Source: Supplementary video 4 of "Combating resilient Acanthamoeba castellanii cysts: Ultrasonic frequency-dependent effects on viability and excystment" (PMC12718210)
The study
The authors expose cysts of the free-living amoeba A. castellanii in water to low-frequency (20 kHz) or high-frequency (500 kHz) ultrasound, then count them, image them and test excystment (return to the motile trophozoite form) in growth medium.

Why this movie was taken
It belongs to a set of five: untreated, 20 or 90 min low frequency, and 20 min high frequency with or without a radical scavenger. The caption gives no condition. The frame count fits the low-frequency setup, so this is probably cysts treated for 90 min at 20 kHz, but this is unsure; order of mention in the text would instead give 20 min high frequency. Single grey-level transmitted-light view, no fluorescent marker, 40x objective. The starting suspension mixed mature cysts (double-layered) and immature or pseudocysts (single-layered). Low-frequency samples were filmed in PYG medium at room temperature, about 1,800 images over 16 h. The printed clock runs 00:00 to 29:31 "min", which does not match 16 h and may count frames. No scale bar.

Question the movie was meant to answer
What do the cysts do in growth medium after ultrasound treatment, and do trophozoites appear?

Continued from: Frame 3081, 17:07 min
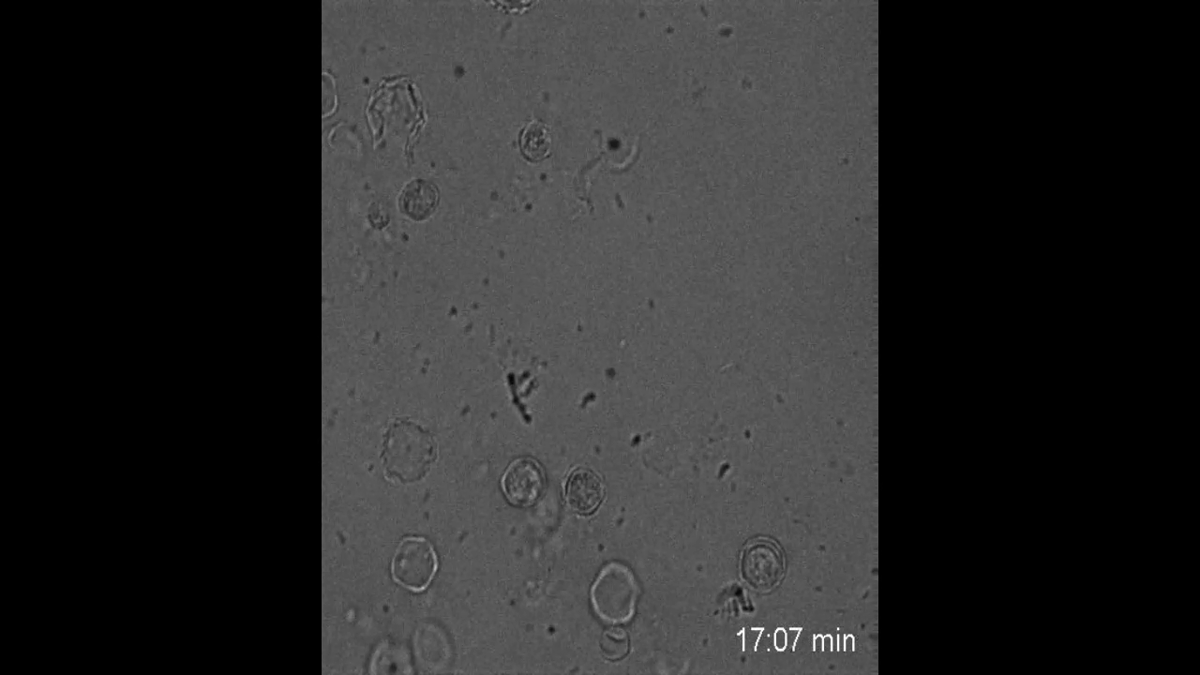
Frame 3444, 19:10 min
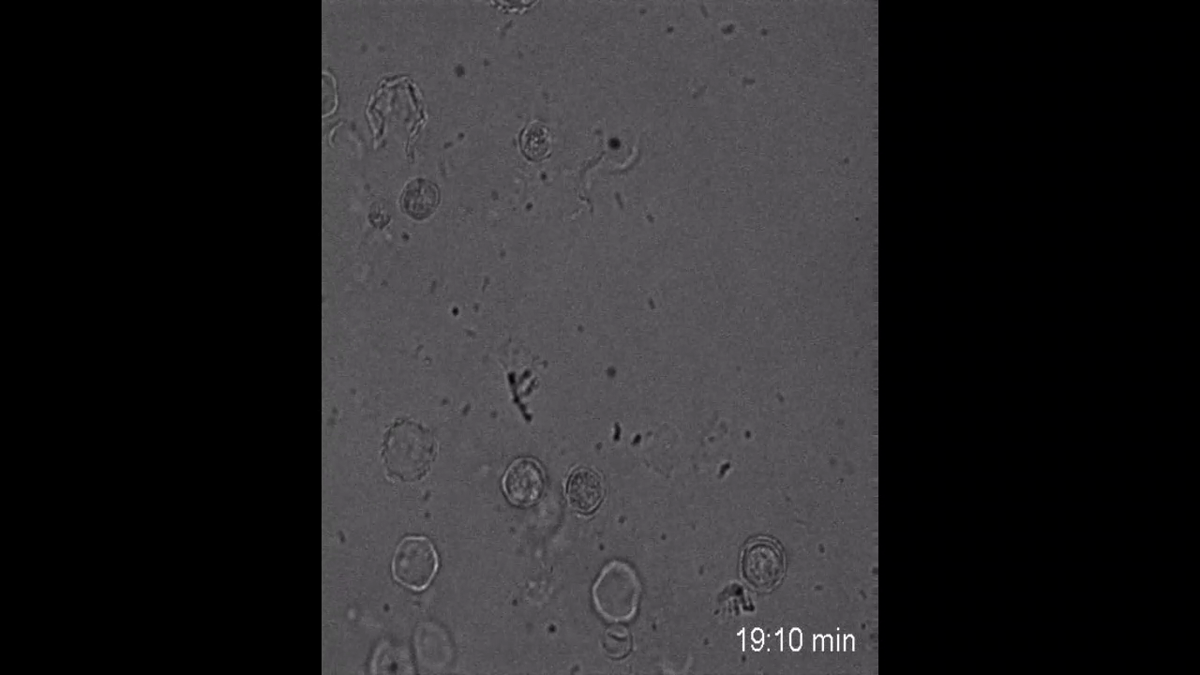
The cysts remain dormant or dead for about another hour, reaching just over ten hours if each clock second is one image. The paired granular cysts, the double-walled cyst and the rounded cysts near the torn wall keep their contents and wall spacing. None opens, and no trophozoite returns. Any survivors are therefore responding slowly to the medium, but the closed walls still cannot tell deep dormancy from death.

The constricted piece beside the branched clump tilts and bends in place through 18:49. By 19:10 it is gone from there, and a similar upright piece lies roughly one cyst diameter away, beside another dark speck. It is probably the same piece, so my view that it was stuck holds only until then: its attachment was weak and gave way. A bacterial pair or debris, moved by flow or by its own motility, would both fit. The branched clump stays fixed and does not grow, giving no support for bacterial multiplication there.

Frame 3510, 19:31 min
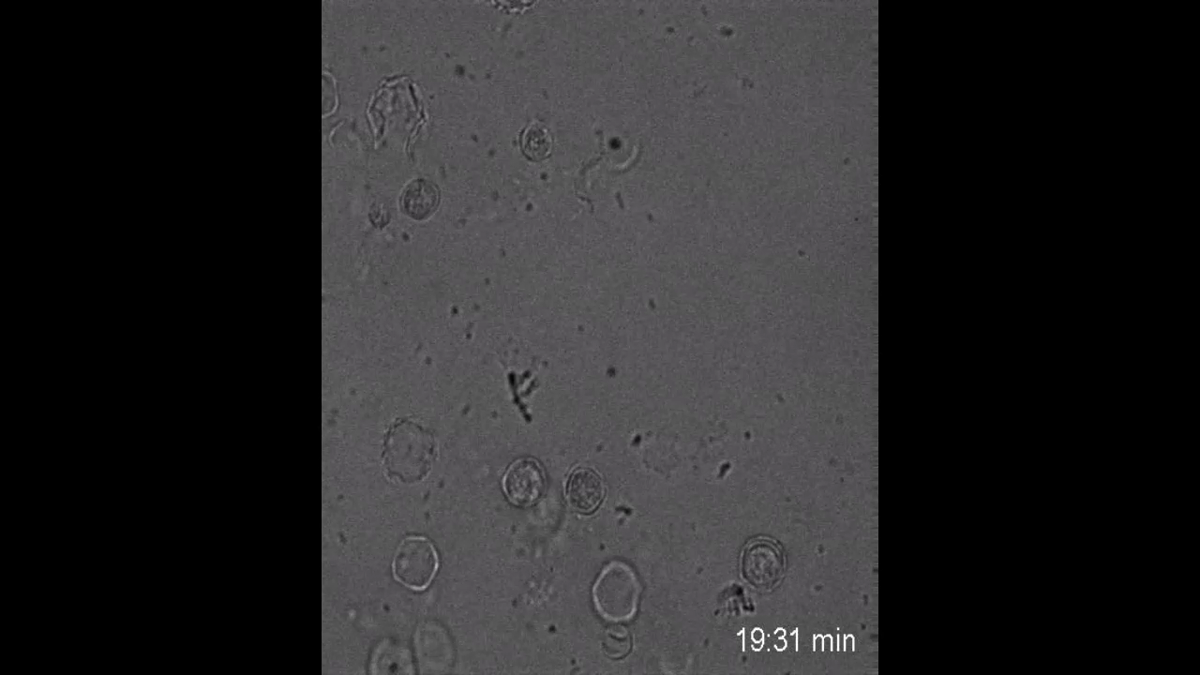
The cysts make no visible move toward excystment over about 11 minutes, if each clock second is one image. The paired granular cysts and the double-walled cyst keep their contents and wall spacing, and no trophozoite enters, so dormancy and death remain unresolved.

The constricted piece, probably a bacterial pair or debris, is now clearly free. It turns from upright to bent and back with little net travel through 19:22, then moves to just beyond the right-hand paired cyst by 19:31, about two cyst diameters from where it began. Its irregular path, tumbling and small displacement suit Brownian motion of a micrometre-sized body, perhaps with slight flow. This makes sustained swimming less likely than I allowed before, since a swimming bacterium would usually travel much farther between images. Its changing bend suggests two parts joined by a flexible link, though tilting could look similar. The dark specks beside its former position stay put, so they are probably stuck to the surface.

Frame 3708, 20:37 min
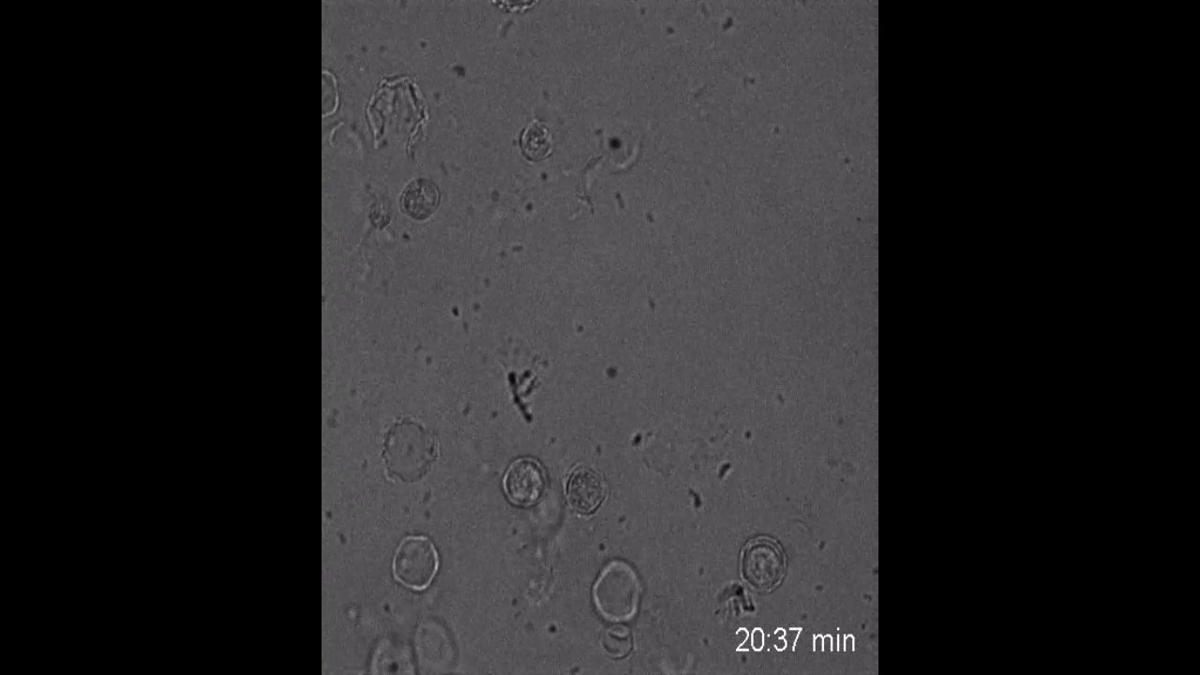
The cysts still do not excyst over about 35 minutes, bringing the total to roughly 11 hours if each clock second is one image. The paired granular cysts and the double-walled cyst stay closed with their contents in place, and no trophozoite returns. The right-hand paired cyst shows its outer layer a little more distinctly, and granules in the uppermost small cyst look coarser, but a slight focus change could produce both.

The free constricted piece, probably a bacterial pair or debris, keeps tumbling and travels about one and a half cyst diameters away from the paired cysts. Its path wavers but never clearly turns back, so weak flow probably adds to the Brownian motion I favoured earlier. A short random walk could look similar, and the slow pace still argues against swimming. The nearby dark specks and the clump beside the double-walled cyst hold position, as expected if they are attached. None visibly multiplies.

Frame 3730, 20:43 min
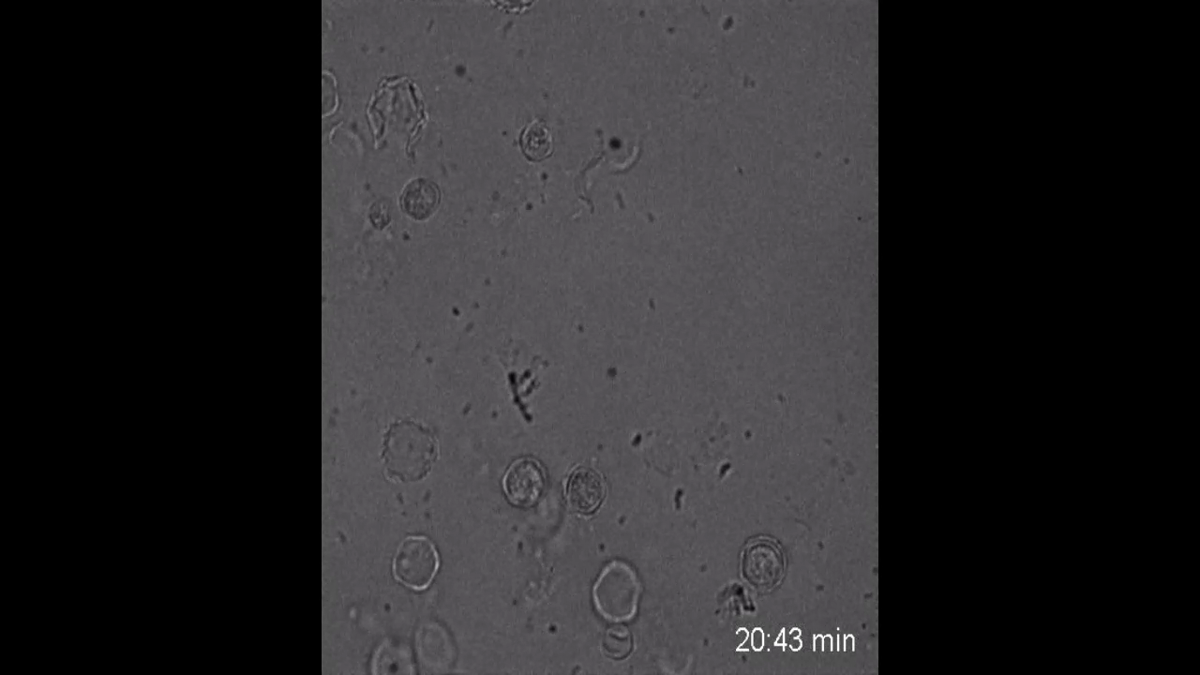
The cysts make no visible move toward excystment over about three minutes, if each clock second is one image. The double-walled cyst keeps its granular body and wall spacing, the paired granular cysts stay closed, and no trophozoite enters. So short a step cannot separate dormancy from death.

The free constricted piece, probably a bacterial pair or debris, swings from a steep bend to a strongly tilted position by 20:40, then stands nearly upright by 20:43. Over the same steps it moves away from the neighbouring dark speck and then partly returns, ending about a third of a cyst diameter nearer the paired cysts. This reversal weakens my earlier suggestion of a steady weak flow and again favours Brownian motion, though a fluctuating current remains possible. The neighbouring specks and the clump beside the double-walled cyst stay put, as attached bodies would, so the bulk of the field is not being carried along.

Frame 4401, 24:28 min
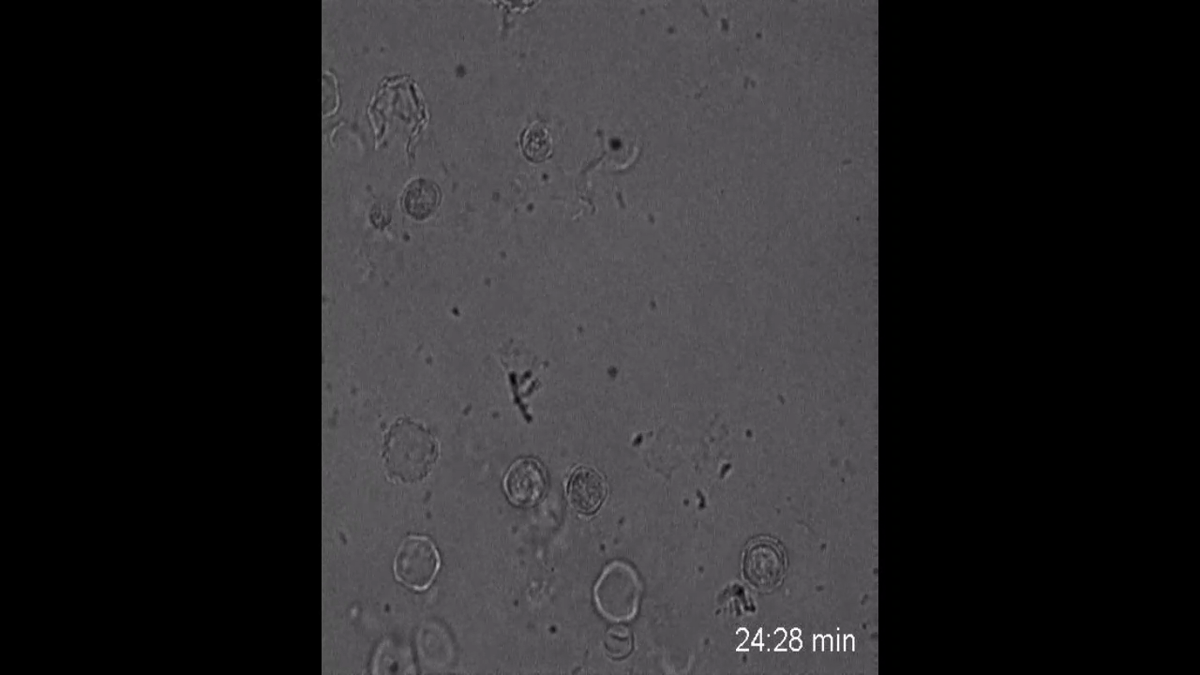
The cysts remain dormant or dead for about two more hours, reaching roughly 13 hours if each clock second is one image. The double-walled cyst keeps its granular body and wall spacing, the paired granular cysts stay closed, and no trophozoite returns. Such prolonged inactivity increasingly suggests that few, if any, of these cysts will excyst within the recording, but it still does not prove death, because healthy cysts can also take longer.

The free constricted piece, probably a bacterial pair or debris, stops wandering. It turns sideways and shifts about half a cyst diameter through 21:58, swings upright by 22:37, then only tilts in place through 24:28. It has probably stuck again, perhaps by one end, as weak adhesion to the surface would allow. A small speck sits beside it at 24:28, but one sighting cannot distinguish a passing particle from a division product. The neighbouring attached bodies neither grow nor multiply, so they give no sign of active bacterial growth.

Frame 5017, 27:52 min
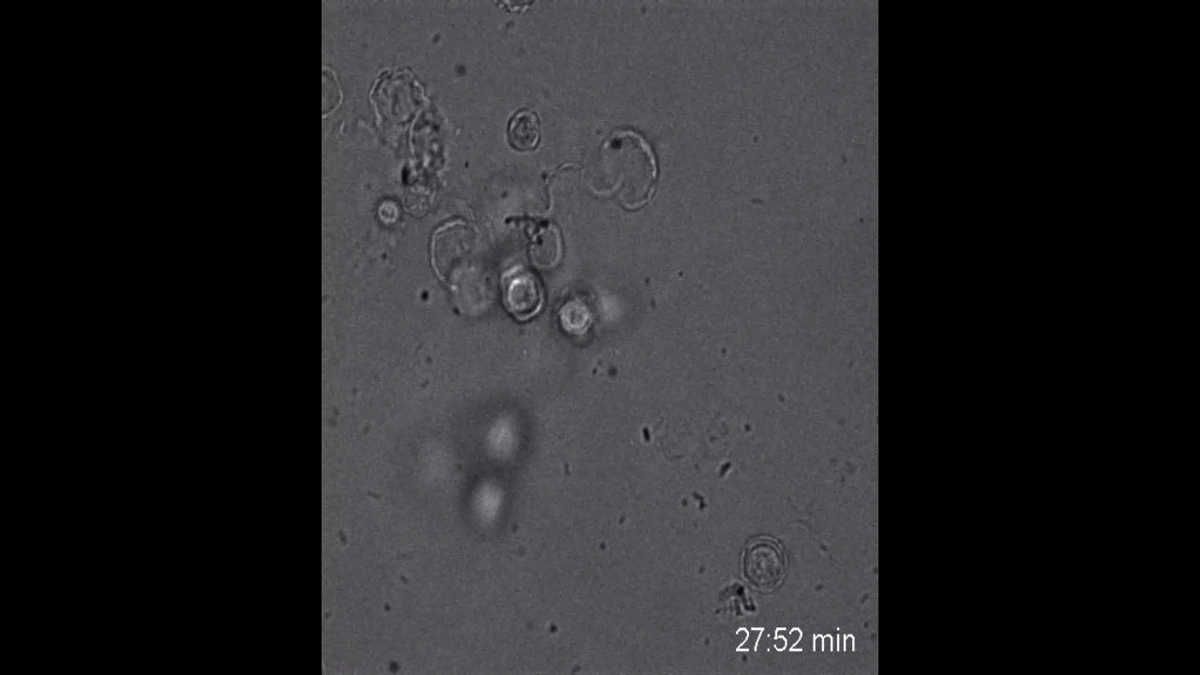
A trophozoite crawls through again and gathers walls and closed cysts as it goes; none visibly opens. The field is still until 27:13. At 27:16, nearly 15 hours in if each clock second is one image, a granular body with angular, changing outlines enters from beyond the field. It moves about two cyst diameters per minute and a half, leaves a thick curved wall beside the curved strip by 27:31, reaches the branched clump at 27:34 and covers the ragged ghost at 27:37. Directed travel, shape change and reversal mark it as a living amoeba, though adhering debris may form part of its mass.

From 27:43 it turns back toward the torn wall, and the material it touched follows: the ghost, an empty wall, the branched clump and the paired cysts travel behind it, with blurred bodies lifted off the surface. The paired cysts move about four diameters, closed; at 27:49 the right one already shows a wrinkled ectocyst. By 27:52 the amoeba lies against the torn wall. The double-walled cyst and many specks stay put, so neither stage movement nor bulk flow explains this: the trophozoite tows a sticky train by traction. Companion movies of this study also show trophozoites carrying cysts on their surface. Whether it is the amoeba seen earlier is unknown.

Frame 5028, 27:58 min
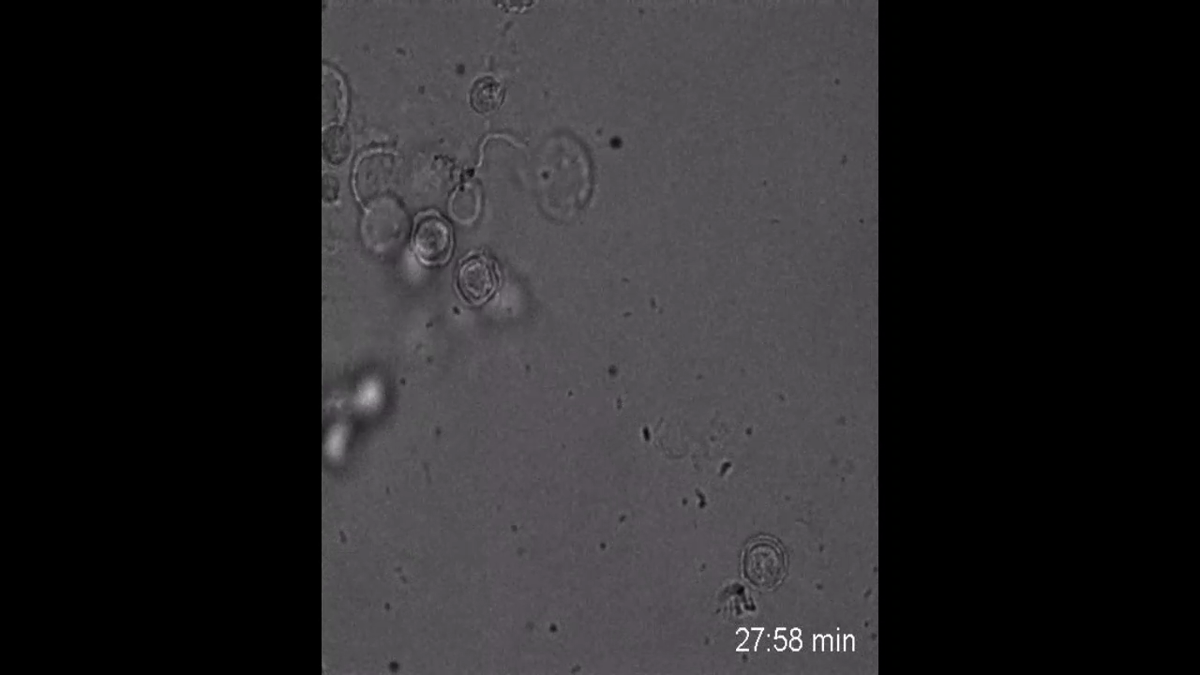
The trophozoite leaves and tows its train after it. At 27:52 it lies granular against the torn wall; by 27:55 it is out of view, and the torn wall and the nearby rounded cysts have been displaced to the field edge beside it. In about three minutes, if each clock second is one image, the linked walls and cysts travel the same way and some leave. The paired cysts move about two diameters by 27:55, then stall. The out-of-focus bodies below overshoot and come partly back, while the small cyst above moves mainly in the second step. Such a jerk, recoil and delayed follow-on suits one puller working on sticky, elastic links. The double-walled cyst and many specks stay fixed, which argues against flow.

The paired cysts come into focus by 27:58, each showing a wrinkled ectocyst around a closed, angular endocyst, so they are mature cysts transported without excysting. Only walls and closed cysts remain where the amoeba was, and no crawling cell is visible.

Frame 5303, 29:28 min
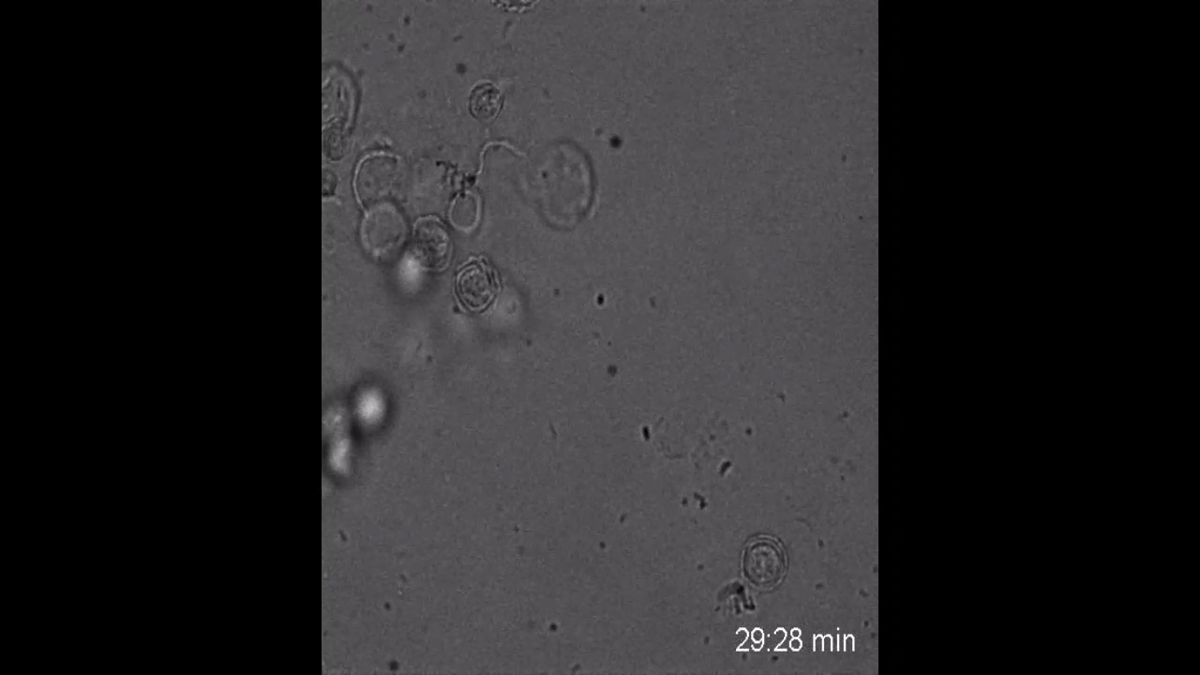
The linked raft of cysts and walls comes to rest, and its cysts remain closed for about another 48 minutes, if each clock second is one image, nearly 16 hours in. Most of the raft settles by a small fraction of a cyst diameter by 28:13, then holds through 29:28. With the trophozoite already out of view, this looks like the tug ending and the stretched links relaxing; a tail of flow is less likely, since unattached neighbours did not stream with the raft.

The left paired cyst loses its crisp outline in that first step, showing a coarser granular interior. It probably tilted or left focus as the raft settled, since nothing further develops. Its partner keeps a wrinkled ectocyst around an angular endocyst, and the double-walled cyst is unchanged.

A dark particle wanders back and forth beside them, as suspended debris or a bacterium would. No trophozoite returns, and being towed has not triggered visible excystment; this does not prove the closed cysts dead.

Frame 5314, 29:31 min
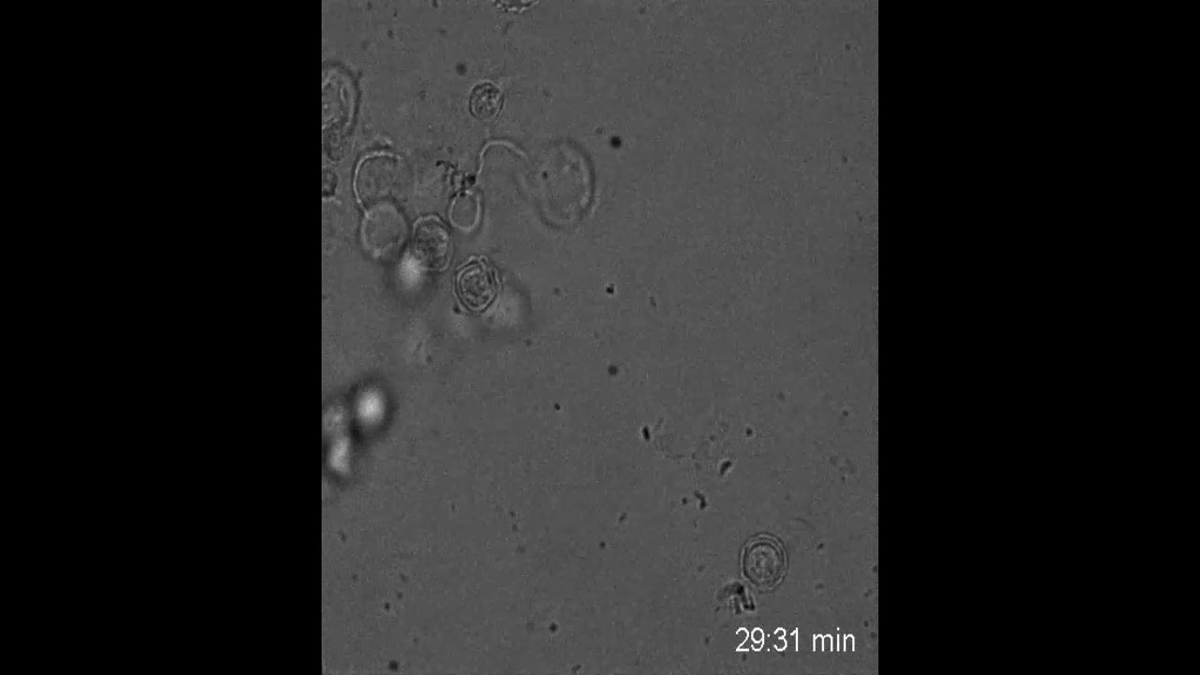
The cysts make no visible move toward excystment in the last minute and a half, if each clock second is one image, so the recording ends at about 16 hours with every traceable cyst still closed. The mature cyst in the raft keeps its wrinkled ectocyst around an angular endocyst, and the double-walled cyst is unchanged. The raft stays where it settled, so the trophozoite that towed it is no longer pulling visibly.

Only small free bodies move. The dark particle shifts about a third of a cyst diameter and turns while nearby specks stay fixed, which suits Brownian motion of debris or a bacterium.

Overall, active trophozoites crossed the field twice, as one cell or several, but both times from outside it, so their origin is unknown, and cysts carried out of view cannot be followed. The remaining cysts could be dead, injured or still dormant; longer culture or a viability stain would be needed to tell.

